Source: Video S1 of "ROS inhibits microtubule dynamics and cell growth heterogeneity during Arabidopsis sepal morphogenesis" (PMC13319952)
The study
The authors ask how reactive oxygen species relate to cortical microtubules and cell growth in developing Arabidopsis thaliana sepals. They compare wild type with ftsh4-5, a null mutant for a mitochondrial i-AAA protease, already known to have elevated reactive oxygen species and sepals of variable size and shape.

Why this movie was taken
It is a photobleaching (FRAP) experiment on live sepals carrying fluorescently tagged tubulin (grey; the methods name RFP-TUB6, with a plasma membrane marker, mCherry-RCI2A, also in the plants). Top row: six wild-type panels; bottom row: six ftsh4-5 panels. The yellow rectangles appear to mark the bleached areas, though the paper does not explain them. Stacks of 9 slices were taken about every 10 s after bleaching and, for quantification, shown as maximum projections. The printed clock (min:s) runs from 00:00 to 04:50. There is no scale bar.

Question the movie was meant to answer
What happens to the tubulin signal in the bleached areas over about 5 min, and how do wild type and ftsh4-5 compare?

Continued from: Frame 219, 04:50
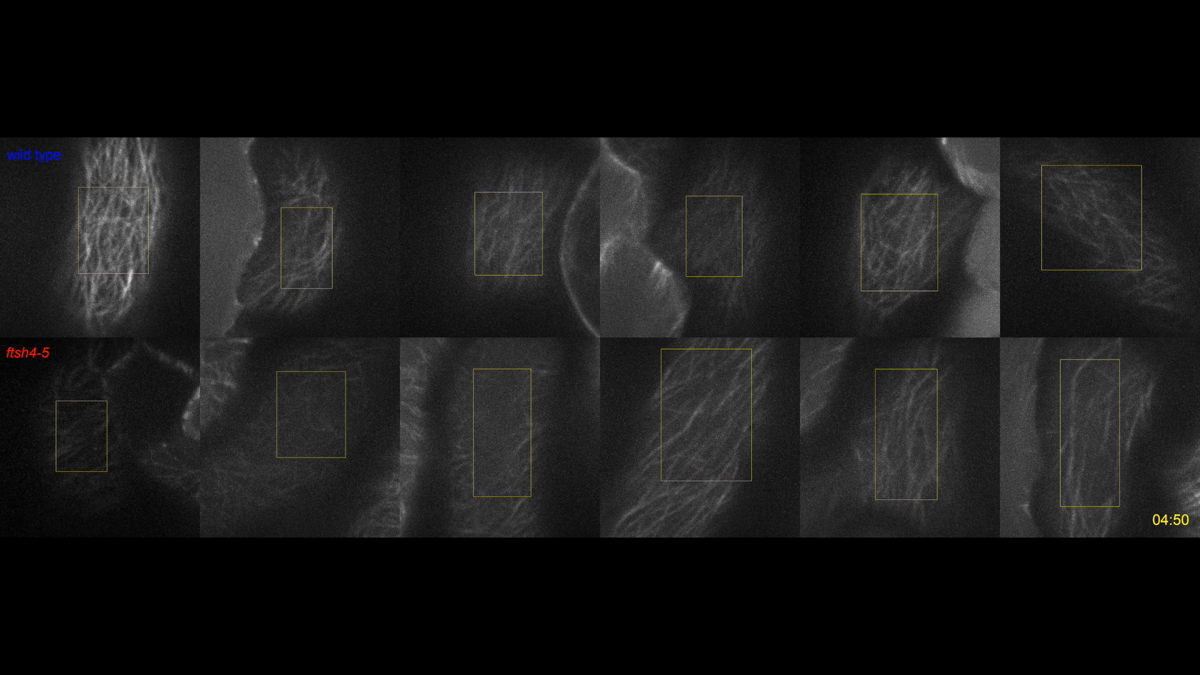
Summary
Sepal epidermal cells continually exchange tubulin between a soluble pool and the cortical microtubules that, in plant cells generally, guide cellulose deposition. Bleaching removed the labelled filaments from both genotypes at 00:00, probably leaving dark polymer in place. By 00:10 wild-type cells, led by the first and fifth, had short labelled dashes scattered through the box, which fits diffusing dimers being captured at many growing ends; several ftsh4-5 cells had fainter ones. By 00:30 wild-type dashes were becoming filaments, and by 01:00 bundles crossed the bleach boundary in the first cell. Most wild-type cells and the first three mutant cells levelled off by about 01:40, whereas the fourth mutant gained filaments until about 02:40 and the sixth until after 03:00. From then on both genotypes mainly remodelled: crossings and bundles changed in the first wild-type cell, a long strand rounded the end of the bleached area in the sixth mutant cell, and finer strands filled the fourth by 04:50.

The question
Labelled tubulin returns as filaments throughout the bleached areas in both genotypes, as strongly at the centre of most boxes as near their edges. Wild type looks faster by eye, but much of that is brighter label. Against each cell's own later level, filament contrast half-recovers in about 7 to 28 s in wild type and 9 to 44 s in ftsh4-5, with medians near 15 s in both; total signal relative to the area outside the box half-recovers in about 30 s in both. The fourth mutant cell is clearly slow and the sixth is slow relative to its unbleached filaments, although these two have the strongest unbleached filaments of the mutant set, so dim label does not explain them. More stable microtubules, fewer growing ends or a sparser array could. The movie therefore shows rapid turnover in both genotypes and slow recovery in some mutant cells, but no general delay. Six cells per genotype could miss a modest difference, focus drifts in several cells, and the role of reactive oxygen species is untested here.

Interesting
1. New filaments follow the surviving array's orientation in about half of the cells, as in the first wild-type and fourth mutant cells, while cells with mixed surroundings, such as the second mutant, show no clear match. Old, dark microtubules may template new growth, preserving cell-scale direction during turnover. The alignment is fairly certain in those cells, the mechanism a guess. Tracking plus ends with EB1 while a second, unbleached tubulin label shows the old polymer would test it.

2. In the fourth ftsh4-5 cell, haze returns within 10 s but filaments take about 45 s to half-recover, and widely spaced bundles at 02:20 become a denser mesh by 04:50. Polymer assembly rather than tubulin supply may be slow there, with branching nucleation or unbundling later filling the gaps, or focus revealing more strands. My confidence is low to moderate, from one cell. Imaging EB1, γ-tubulin complexes and katanin in unbleached mutant cells would help.

3. Beside the third mutant cell, a neighbour's short, regularly spaced strands meet the shared edge steeply, whereas the bleached cell's filaments run obliquely. Neighbours may orient their arrays independently, perhaps contributing to variable growth. My confidence is low, because the neighbour is seen only at its margin. Mapping array orientation and growth cell by cell in both genotypes would test it.

